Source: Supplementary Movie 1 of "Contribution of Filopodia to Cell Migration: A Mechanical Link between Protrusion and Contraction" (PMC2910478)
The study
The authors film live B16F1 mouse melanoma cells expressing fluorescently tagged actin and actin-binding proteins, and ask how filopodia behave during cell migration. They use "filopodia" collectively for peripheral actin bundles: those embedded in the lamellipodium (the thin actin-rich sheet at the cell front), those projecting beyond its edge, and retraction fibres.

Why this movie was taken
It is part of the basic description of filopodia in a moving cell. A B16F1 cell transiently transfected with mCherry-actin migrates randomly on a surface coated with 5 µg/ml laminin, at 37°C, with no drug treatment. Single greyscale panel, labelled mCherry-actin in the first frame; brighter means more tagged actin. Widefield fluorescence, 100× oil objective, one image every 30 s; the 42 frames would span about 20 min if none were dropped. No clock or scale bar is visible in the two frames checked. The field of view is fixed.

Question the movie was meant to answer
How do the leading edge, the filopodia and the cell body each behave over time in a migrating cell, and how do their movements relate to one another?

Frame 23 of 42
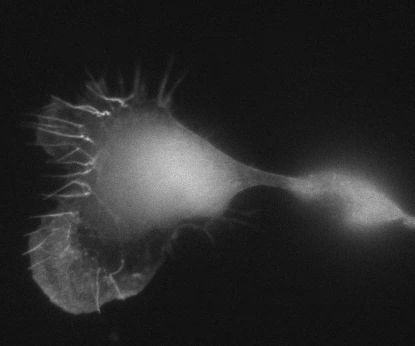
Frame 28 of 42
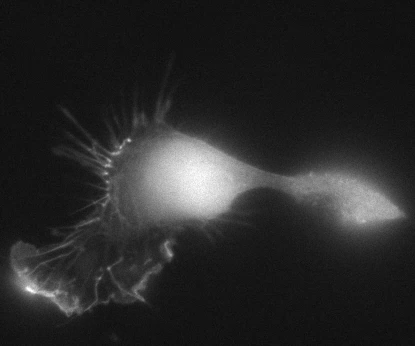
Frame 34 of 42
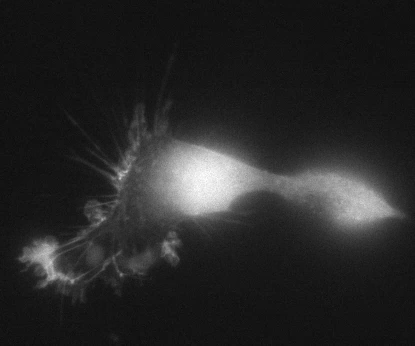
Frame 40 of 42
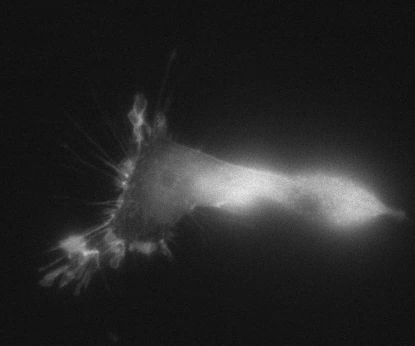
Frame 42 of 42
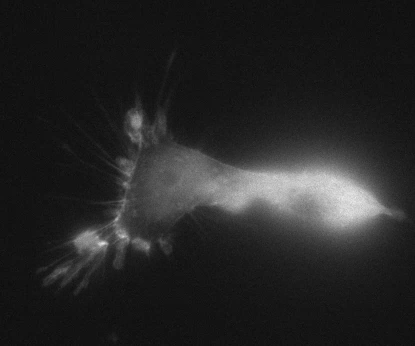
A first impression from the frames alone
Front cytoplasm drains through the neck into a rear bulge that still creeps forward, while the front stays tethered. Seen: the thick bright front mass shifts tailward, the neck fills, and by frame 42 the mass is continuous with the rear bulge. The upper fibres, lower finger tips and tail tip stay nearly fixed, and the bulge does not retreat. Most of the shift falls in the last 2 min, after much slower creep. Known: myosin contraction can drive cytoplasmic flow between connected compartments. Inference: the neck acts as a conduit between two pools, and a pressure difference or a widening neck starts rapid transfer. The cell then changes length and volume distribution without moving its outer attachments. Widefield brightness also depends on thickness, so part of this could be a change in height.

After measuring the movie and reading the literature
Cell contents shift backwards after its front collapses
In one filmed melanoma cell whose front sheet had collapsed, much of the thick material behind the front shifted backwards into a widening neck during the last two minutes and began to fill the rear swelling, while the thin front fibres and the tail tip hardly moved.

The tests that would settle the mechanism (volume marker, particle tracks, myosin and nuclear labels) cannot be run on this film, and the substitute I could run, texture tracking, showed no rearward flow. What follows is one event in one cell, in 1 of 6 movies.

A melanoma cell crawls left, trailing a narrow neck and a swollen rear. At about 10 min its front sheet collapses, and over the next five minutes the thick body behind it brightens as the collapsed region loses signal. Then the body shifts backwards. Between frames 36 and 42 the front body loses 544 (thousand units) of actin signal; neck and rear gain 493, or 91% of it, while the field total falls 6%. Flattening in place would not do this, so a pure height change is unlikely. Drift, saturation and repeated frames were excluded.

Signal crossing the neck creeps at 0.4-0.9% of the total per frame in all 17 frames to frame 37, then runs at 1.25-5.6% in all five frames 38-42. The neck had doubled in width, 13 to 27 pixels, before it jumped to 37. The film ends mid-event.

The first wording needs narrowing. Until frame 39 only the neck fills; the rear gains in just three frames. Upper fibres, finger tips and tail tip barely move and the bulge creeps forward, but the lower-left knot retracts about 40 pixels. The halo above the rear also rises, so thickening contributes.

Transfer is measured; cause is not. Contraction-driven bulk flow is my slight preference (about 50%); a contractile body displaced as a unit is close behind (about 40%). Which comes first, neck opening or inflow, cannot be resolved at 30 s per frame.

None of five other movies repeats it. In two of them, Movies 3 and 4, similarly shaped cells pass rear contents forwards; Movie 7 collapses without a neck.

The paper shows the end state in Fig. 2a at 20', without comment in the passages read. Its text and Fig. 2b report forward nuclear displacement of 0.8 um/min for 10-20 min. Most body signal moves tailward then, whereas the rear bulge advances at a similar rate; the nucleus may sit in the bulge, but I could not identify it.

Reversal after front loss and minutes-long pressure gradients are described already. What remains new is the time course in one cell, possibly helped by light damage.

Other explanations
1. Contractile cell body (gel, cortex, perhaps nucleus) hauled or displaced rearward as a unit rather than fluid flowing (about 40%). For: the mass keeps a visible trailing edge and a travelling bulge on its underside, frames 40-42; no texture flow detected; Movie 3's nucleus-containing rear body moves as a unit, though forwards. Against: the mass loses shape and spreads into neck and bulge. Not excluded. Nucleus not located: dark patches near x 365 (frame 1) and x 310, y 205 (frames 39-42) are only suggestive.

2. Height change only, no transfer (about 5%). For: halo above the rear rises. Against: flattening in place should roughly preserve each compartment's widefield sum; instead front -42%, rear +30%.

3. Blur, focus or exposure artefact (about 3%). Against: fine detail persists, no drift or saturation, near-stable total.

4. Phototoxic or dying retraction (contributory, perhaps 25%; not exclusive). The paper warns of phototoxicity; ruffles and collapse precede the shift. Not testable here.

5. Ordinary polarity reversal (probability not assigned). No new rear lamellipodium is seen by frame 42; the film is too short to tell.

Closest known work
PMC7153896 (opened by keyword) is the nearest paper besides the source: MDA-MB-231 cells on short lanes lose the lamellipodium, compact and later reverse. Same: front loss followed by redistribution toward the other end. Differs: confinement, about 100 min reversal time, no neck-mediated transfer in the passages read.

PMC2910478 (source, opened): same cell; outcome visible at 20', text reports forward body motion.

PMC13008352 (opened by keyword): minutes-long intracellular pressure gradients and flow. Same: makes the driver plausible. Differs: imposed pressure or indentation, not a migrating two-lobed cell.

PMC10645513 (abstract only): cortical contraction drives bulk flow in elongated cells; Drosophila embryo, model.

Left as new: only the time course in one cell, slow creep and neck widening, then a fast rearward shift with both ends pinned. Leads from memory, unopened and not tests: cytoplasm shuttling between lobes of dividing cells, and oscillating detached cells; searches did not retrieve them.

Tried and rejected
Tested and rejected: height-only change, blur/focus artefact, drift, saturation, repeated frames. Texture registration found no rearward flow in the front and slight forward motion in the rear: counted against fluid flow, but weak. Registration failed on the lower fingers (correlations near 0), so the knot centroid was used. No neck-width-to-flow law was fitted because the jump is one frame wide. A bright-fraction measure of Movie 3 was unusable owing to contrast jumps; comparisons with other movies are by eye. Locating the nucleus was inconclusive.

